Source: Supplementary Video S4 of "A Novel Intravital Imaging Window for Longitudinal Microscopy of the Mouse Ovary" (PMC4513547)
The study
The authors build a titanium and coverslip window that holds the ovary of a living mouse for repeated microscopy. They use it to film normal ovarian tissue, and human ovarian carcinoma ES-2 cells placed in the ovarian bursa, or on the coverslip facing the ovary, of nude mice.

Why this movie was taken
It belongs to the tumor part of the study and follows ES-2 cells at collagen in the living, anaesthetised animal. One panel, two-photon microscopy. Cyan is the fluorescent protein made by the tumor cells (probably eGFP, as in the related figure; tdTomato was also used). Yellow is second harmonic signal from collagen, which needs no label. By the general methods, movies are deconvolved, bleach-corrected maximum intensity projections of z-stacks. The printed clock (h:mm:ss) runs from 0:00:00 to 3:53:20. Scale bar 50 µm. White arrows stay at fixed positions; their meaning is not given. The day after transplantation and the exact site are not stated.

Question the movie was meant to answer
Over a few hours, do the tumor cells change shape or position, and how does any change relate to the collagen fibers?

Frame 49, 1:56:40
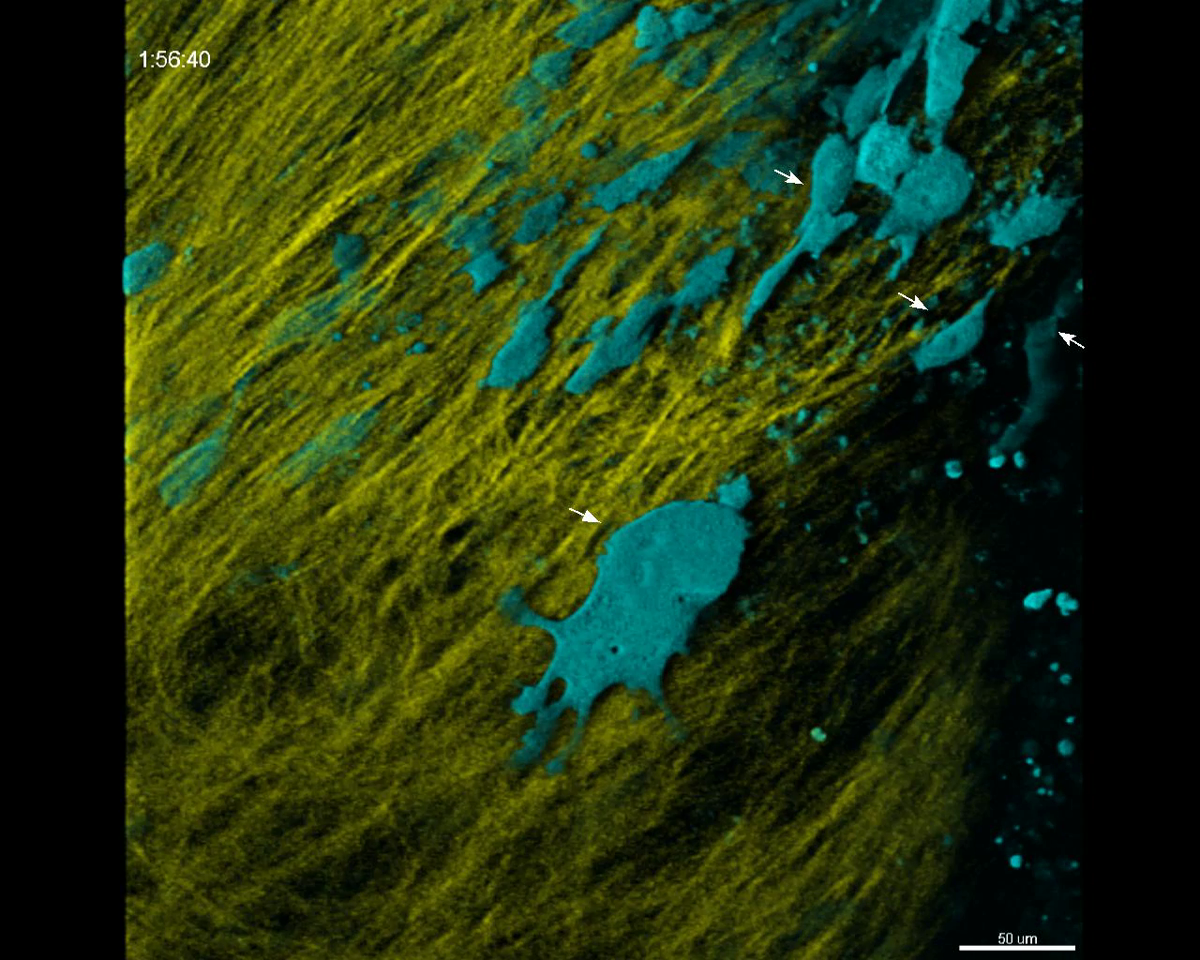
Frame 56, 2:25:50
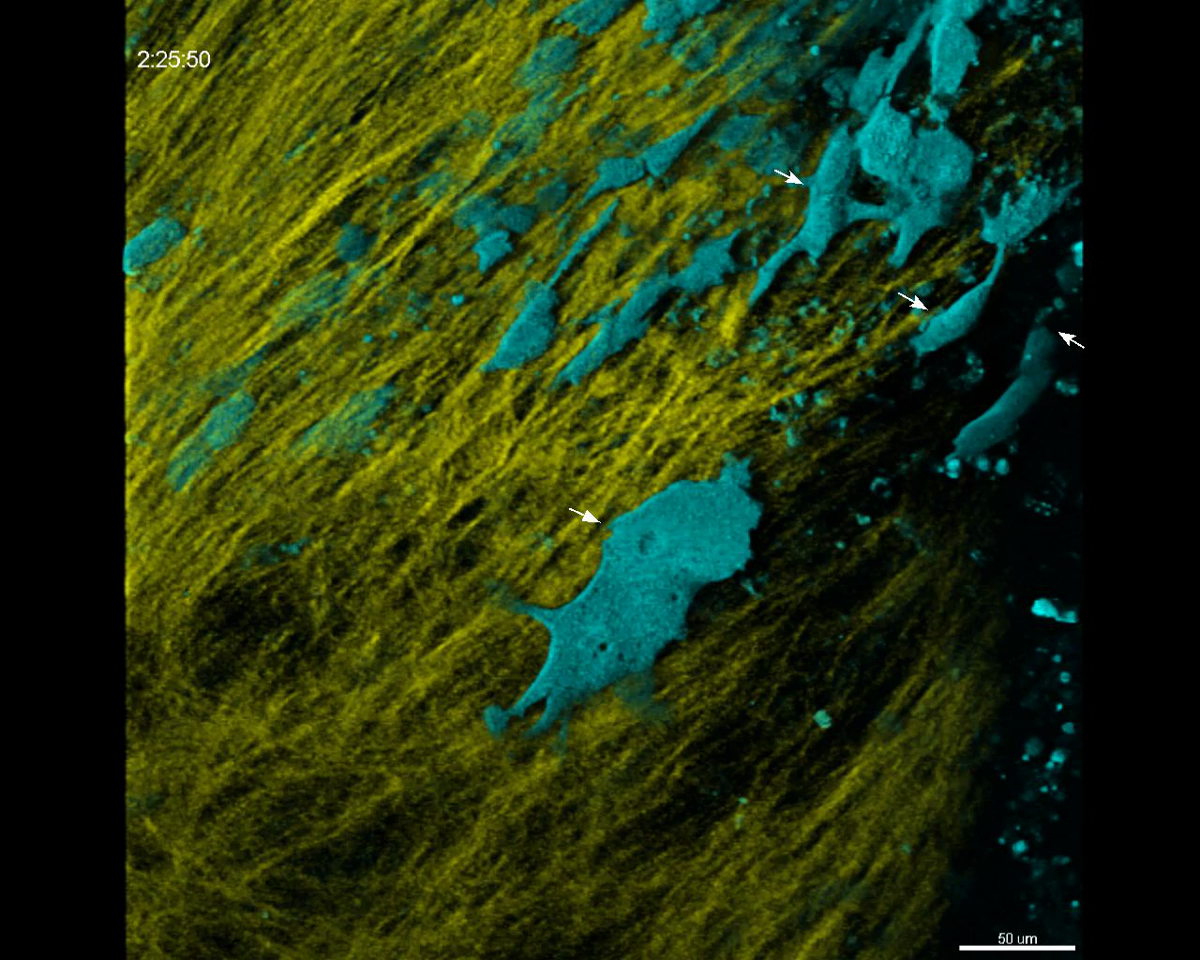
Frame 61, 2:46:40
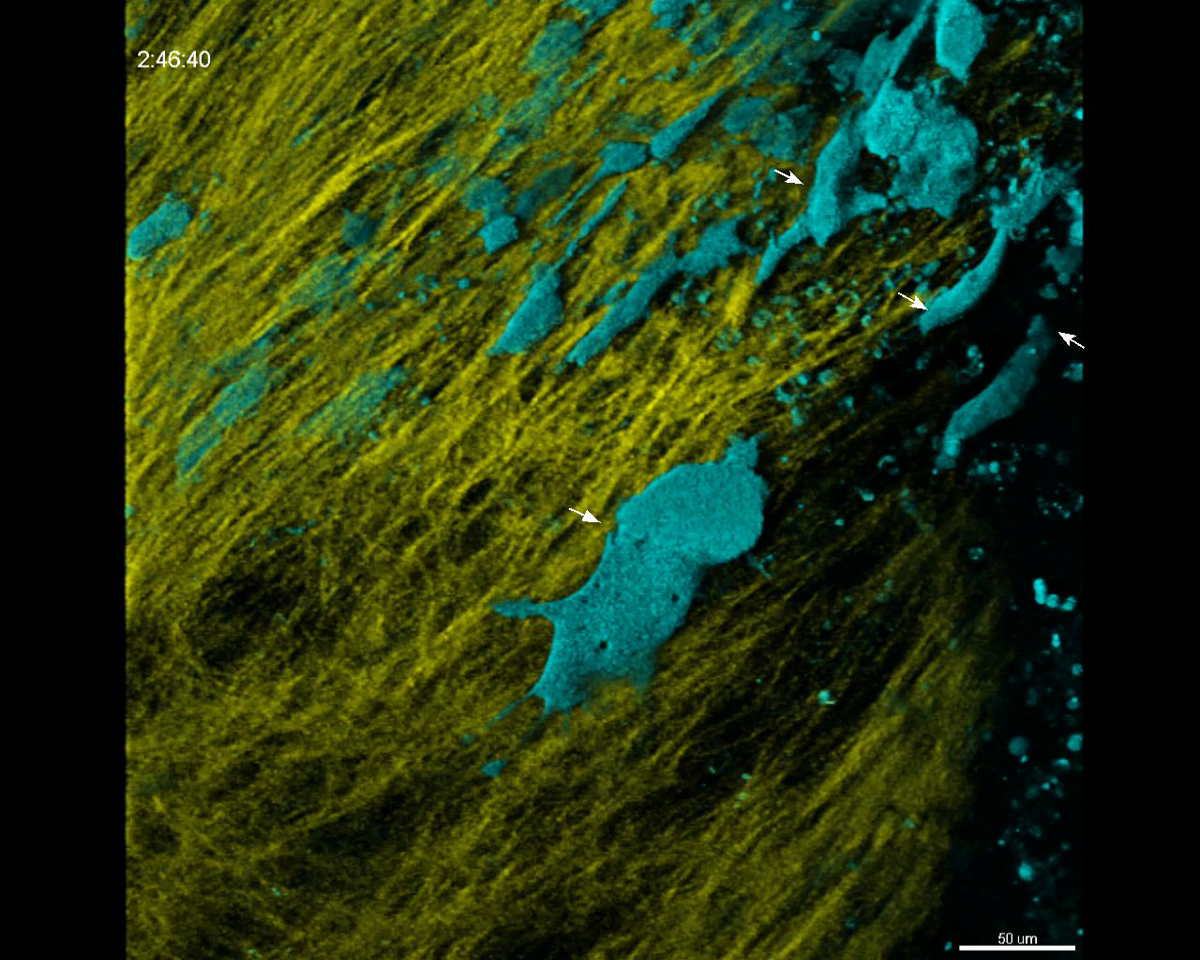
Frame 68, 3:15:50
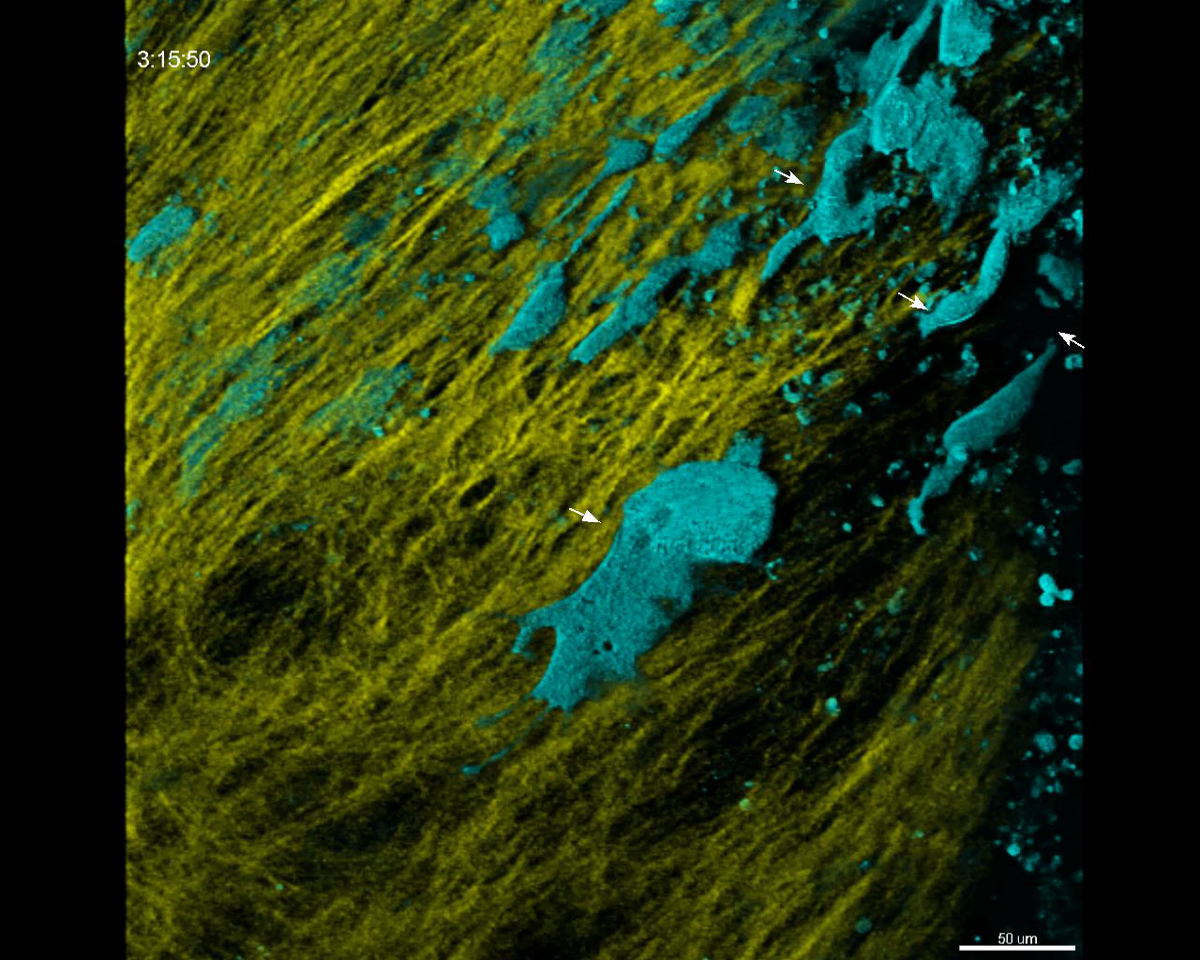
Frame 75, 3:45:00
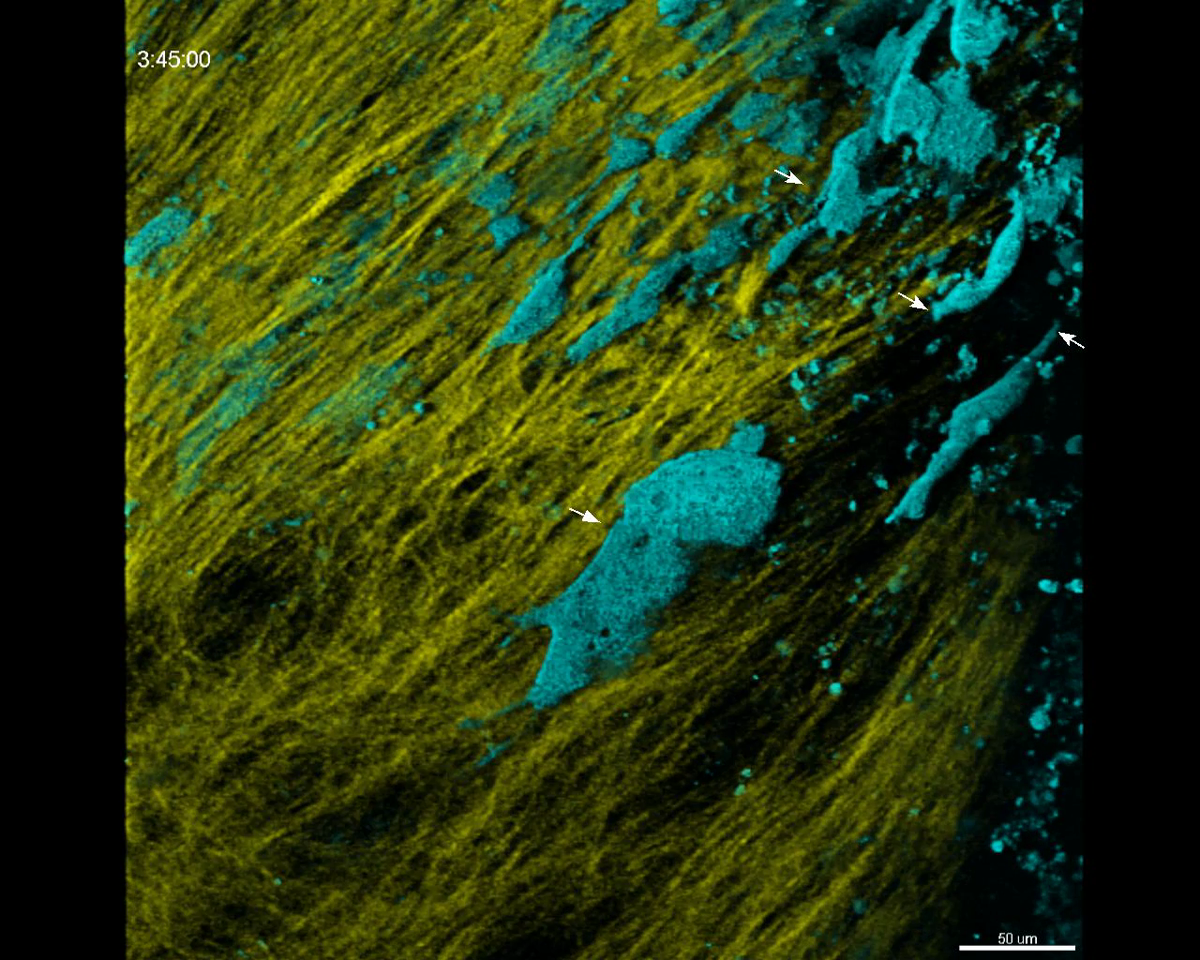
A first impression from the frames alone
The process stops at a dense collagen knot and then shortens as the knot and the cell come closer. Frames: a bright collagen patch is present from the start. The long process reaches it at about 1:40–1:56, stops advancing, and stays next to it. The knot later looks more compact and bar-like, in line with the process, while the visible process becomes shorter. Knowledge: cells can pull in collagen through integrin-linked contraction. Inference: the tip may be anchored, with the cell reeling in fibers or the drifting matrix pushing the anchor toward the cell. This would be cell–matrix mechanical coupling, not simple guidance.

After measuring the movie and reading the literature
Tumor cell arm stops beside a collagen bundle
In one cell, a tumor cell's arm grew along ovarian collagen and paused beside a bright fiber bundle for about 40 minutes, but the bundle's later movement was the same as that of the surrounding tissue sliding across the view, so the film gives no sign that the cell pulled it.

The claim of mechanical coupling needs contact in depth, a test of force and repeats. None can be had from this projected movie, and the event was seen once (1 of 1 cell).

In the living ovary, a tumor cell in the upper right extends a long process along collagen. A bright bundle lies ahead of it from the first image. Relative to that bundle the tip closes from 94 px to about 28 px between frames 39 and 46, then holds for about 40 min. The bundle core shows no cyan, so nothing suggests that the process continued beneath it, though depth is unknown. This half of the observation holds.

The second half mostly does not. From frame 45 to 77 the bundle moves about 56 px (24 µm) up and right, and its neighbours predict that motion within 1-2 px; residuals reach 3.6 px in two other time windows. Of 17 tracked cell segments, 13 also move within 10 px of the matrix, and 4 do not. Against fixed arrows the drift is easily read as a knot moving. The bundle does not compact. A search for collagen pulled toward the cell gave -1.6 px, inside the range of four control sites; a synthetic 2.6 µm pull only just exceeded those controls, so smaller pulls would be missed.

I cannot say whether the cell body itself advanced. My first measure suggested a constant distance, but it was nearly fixed by construction and is withdrawn. Patch tracking gave -5.7 to +8.3 µm toward the bundle, median +2.4, in nine runs, with a control cell at +0.8 and +1.9. A few µm of ordinary advance is therefore possible. The late tip retreat is also disputed: thresholding and local brightness show it, patch tracking does not. The large apparent shortening is inflated by base widening and a side branch.

In vitro, cancer cells displace fibers by 2.6-7.1 µm, and long protrusions drag collagen by myosin II. Here no such displacement was detected. The source already reports protrusions along fibers and fibers as attachment sites; Figures 5, 6 and S5 add no measurement of this event. What is left as new is one timed pause beside one bundle. Its cause is untested, and Video S3 offers no comparable case.

Conclusion: a real pause of one process; bundle movement explained by tissue drift within measurement error; reeling-in not supported, weak pulling not excluded.

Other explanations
1) Cell reels collagen in. For: process reaches a bundle; visible thin part shortens; pulling known in vitro. Against: no bundle displacement toward the cell above local drift, no compaction. Pull under about 2 µm, or tension without displacement, not excluded. About 0.06. 2) Cell body pulls itself forward on an anchored tip while the bundle stays put. For: tip patch moves with the tissue, median body motion +2.4 µm toward the bundle, thin part shortens. Against: body tracking scatters from -5.7 to +8.3 µm and a control cell gives up to +1.9; ordinary mesenchymal advance would look the same. About 0.10; compatible with drift of the bundle. 3) Matrix drift pushes an anchored tip toward a stationary cell. Against: the component holding the cell shows a patch displacement of (+29,-46) px against matrix (+29,-46) (the patch lies on a neighbouring cell of the group), and body patches stay within several µm in the tissue frame. About 0.03. 4) Arrest is depth occlusion. For: Easy 3D projection with shading. Against: blue at the bundle core stays 4-6 grey levels; depth still unknown. About 0.06. 5) Group-scale contraction. For: about -6% area, frames 45-77. Against: follows about +4% and is a field-wide gradient by eye; tilt or settling fits as well.

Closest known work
Nearest opened: PMC4513547 (source, opened), same movie: protrusions along fibers and fibers as attachment sites; left over is only the timed pause of 1 process beside 1 bundle. PMC10605924 (opened in part): spheroid cells extend 30-100 µm protrusions at about 21-25 µm/h that grip collagen by integrin α2β1 and pull it inward by myosin II; same: long process on collagen; differs: in vitro, measured inward collagen motion, not detected here. PMC9098560 (opened in part): bladder cancer cells push and pull collagen, maximal displacements 2.6-7.1 µm; differs: in vitro, real displacement; its lower end is near my detection limit. Not opened, openings only: PMC4589685 (alignment directs protrusions), PMC5206731 (spheroids align collagen, SHG).

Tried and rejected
Withdrawn: constant bundle-body distance and 8% tip-to-body shortening, because the landmark was read at fixed height. Replacement body tracking was inconclusive: patch sizes and directions disagree, and mask registration gave +6.1, +2.1, +2.8 and -0.7 µm with weak agreement (0.77-0.79). Tracking failed for memory and by a frame-index error; both rerun. Rejected: compaction. Not supported: cell-centred regional contraction. Literature searches gave no matching in vivo case among the titles and openings returned.

